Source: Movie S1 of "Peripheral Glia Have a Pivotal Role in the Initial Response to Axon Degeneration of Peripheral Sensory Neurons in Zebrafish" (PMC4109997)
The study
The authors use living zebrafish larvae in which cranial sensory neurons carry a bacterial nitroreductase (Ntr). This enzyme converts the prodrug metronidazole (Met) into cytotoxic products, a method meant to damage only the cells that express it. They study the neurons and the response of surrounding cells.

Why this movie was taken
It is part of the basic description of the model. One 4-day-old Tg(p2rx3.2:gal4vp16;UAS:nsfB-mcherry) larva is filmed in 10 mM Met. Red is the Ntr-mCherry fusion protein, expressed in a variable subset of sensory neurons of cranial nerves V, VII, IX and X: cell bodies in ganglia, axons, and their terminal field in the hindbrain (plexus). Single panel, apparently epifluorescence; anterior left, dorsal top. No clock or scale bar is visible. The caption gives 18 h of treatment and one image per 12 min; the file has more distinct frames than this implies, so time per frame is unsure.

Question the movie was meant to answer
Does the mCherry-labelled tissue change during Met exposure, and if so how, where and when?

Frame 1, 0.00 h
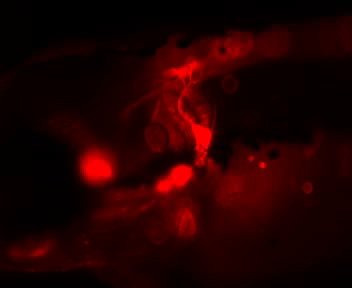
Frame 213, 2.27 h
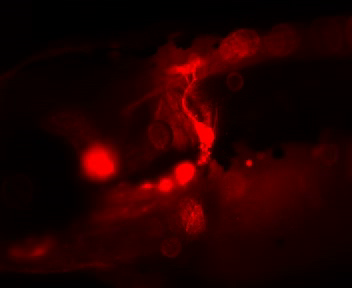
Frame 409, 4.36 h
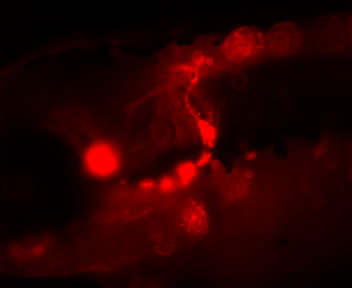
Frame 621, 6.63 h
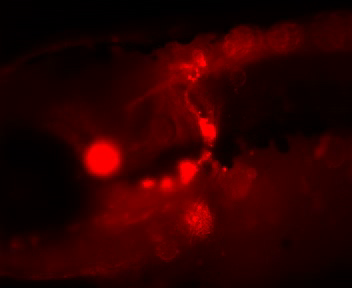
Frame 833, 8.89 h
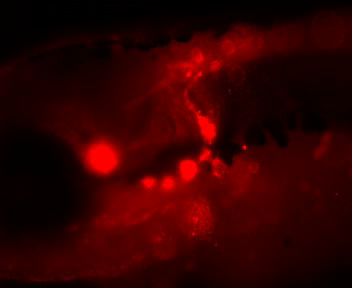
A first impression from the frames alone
The central terminals visibly fail before the bundle and most of the somata. Frames: the compact plexus at 2.57 h is dimmer and broken by 3.6-4.4 h. The bundle stays traceable, then becomes a thin uneven thread by 6.63 h, while the ganglion core is still saturated. Knowledge: axons can degenerate by a local programme before their somata die, and earlier work cited in the notes reports early distal axon change in this line. Inference: terminals may be the weakest compartment, because of high local energy demand or collapse of somatic supply. Alternatively, saturation hides earlier soma loss.

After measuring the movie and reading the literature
Nerve endings dim before cell-body cluster visibly shrinks
In 2 of 3 drug-treated larvae the nerve endings and the nerve lose red label before the overexposed cell-body cluster visibly shrinks, but no larva clearly shows the full order endings, then nerve, then cell bodies, and the authors' own cell-death counts put death slightly before or alongside axon damage.

The tests that could settle whether nerve endings die first are missing: no untreated red movie, no single neurons, no death reporter in the filmed larva. The one soma-death measure available goes against it. In the paper's acridine orange counts, labelled cells in the ganglia are doubled after 2 h of drug and still raised at 5 h.

What the movie does show is a fading of the compact plexus. Its anterior arm has lost about a third of its amplitude by frame 289 and more than half by 433, and a free local search excludes drift. Behind it bright blobs form, so this is redistribution as well as loss. The axon bundle does not wait. Its middle starts to dim at about frame 180, beside about 204 for the middle plexus, and falls further. The dorsal ganglion changes later: its area holds to frame 289 and has dropped 28% by 385, well inside the interval in which it was described as lasting.

That lag appears in 2 of 3 drug-treated larvae. S4 repeats it, without a clean order between plexus and bundle. In S5, without peripheral glia, the plexus falls before the bundle, as the first reader proposed, but the ganglion row falls with the plexus. The full sequence of endings, bundle, somata is clear in 0 of 3.

Several measurements weaken even the lag. The ganglion is clipped, and my simulation shows that modest dimming could hide, while loss of a few cells would be invisible. The neck of the ganglion shrinks from the first frames, before the plexus. A structure beside the bundle fades with it, and the ganglion outline and proximal bundle later partly recover; in S4 a skin region also dims and in S5 the anterior plexus recovers. Focus, movement or haze therefore contributes.

The paper already reports puncta in axons and plexus from 2-3 h, citing this movie. Electron microscopy at 4 h finds damaged axons and somata together. The authors conclude that death comes slightly before, or with, axon degeneration, and their later paper repeats that order. In single alpha-synuclein neurons, swelling preceded death but fragmentation did not: a process can look sick first without dying first.

My inference is that one insult reaches the whole neuron and that thin unsaturated parts reveal it sooner. Local axonal failure is not excluded, but it is untested here. Unsaturated single-neuron imaging with a death reporter, an untreated control and sarm1 loss would decide.

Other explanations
1. Central processes truly fail before their own somata by an axon-autonomous programme (about 18%). For: processes lead the ganglion in 2 of 3 larvae. Against: AO at 2 h, authors' stated order, ganglion row falls with plexus in S5, no single neuron resolved. The narrower claim that terminals lead the bundle too (about 7%, inside this 18%): for, S1 anterior arm and S5; against, S1 middle bundle and mixed order in S4.
2. Local refocus, tilt, movement or haze gives most of the dimming (about 15%). For: otic structure fades, median background rises 22 to 33 by 625, gV area grows, proximal bundle later recovers, S4 skin control falls and S5 anterior plexus recovers. Against: other structures in S1 hold contrast to 385 and blobs form in the plexus.
3. Photobleaching alone (under 5%): gV grows and other somata barely change. No untreated red movie to exclude it directly.

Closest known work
Nearest: PMC4109997 (source, opened): same movie and same plexus and axon change, but concludes death is slightly earlier or simultaneous. Left as new: only a measured lag of the clipped ganglion outline behind its processes, in 2 of 3 larvae.
PMC4749159 (same lab, passages opened): first 5 h are increased cell death followed closely by the beginnings of axonal degeneration.
PMC4007408 (passages opened): single zebrafish sensory neurons with alpha-synuclein; swelling precedes death in 9 of 9, fragmentation does not precede soma changes and is not retrograde; WldS delays axon part only. Different insult, resolves single cells.
PMC13474575 (passages opened): Ntr/Met death in retinal neurons implicates parthanatos; no axon-soma order in the passages read.
PMC3780720 (not opened; abstract opening): axon degeneration distinct from cell-body death.

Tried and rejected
Whole-plexus mean as terminal measure: contaminated by a round cell and new blobs; replaced by arm and middle-plexus measures. Fork measure: rises as bright puncta enter it, in S1 and S4. Otic std/mean as focus control: diluted by haze, replaced by absolute contrast. Saturated-pixel area alone as soma measure: replaced by >=200 area and edge mean plus a clipping simulation. Neck ROI as soma measure: falls from the first frames, possibly by movement. S2/S3 as untreated red controls: no usable red.

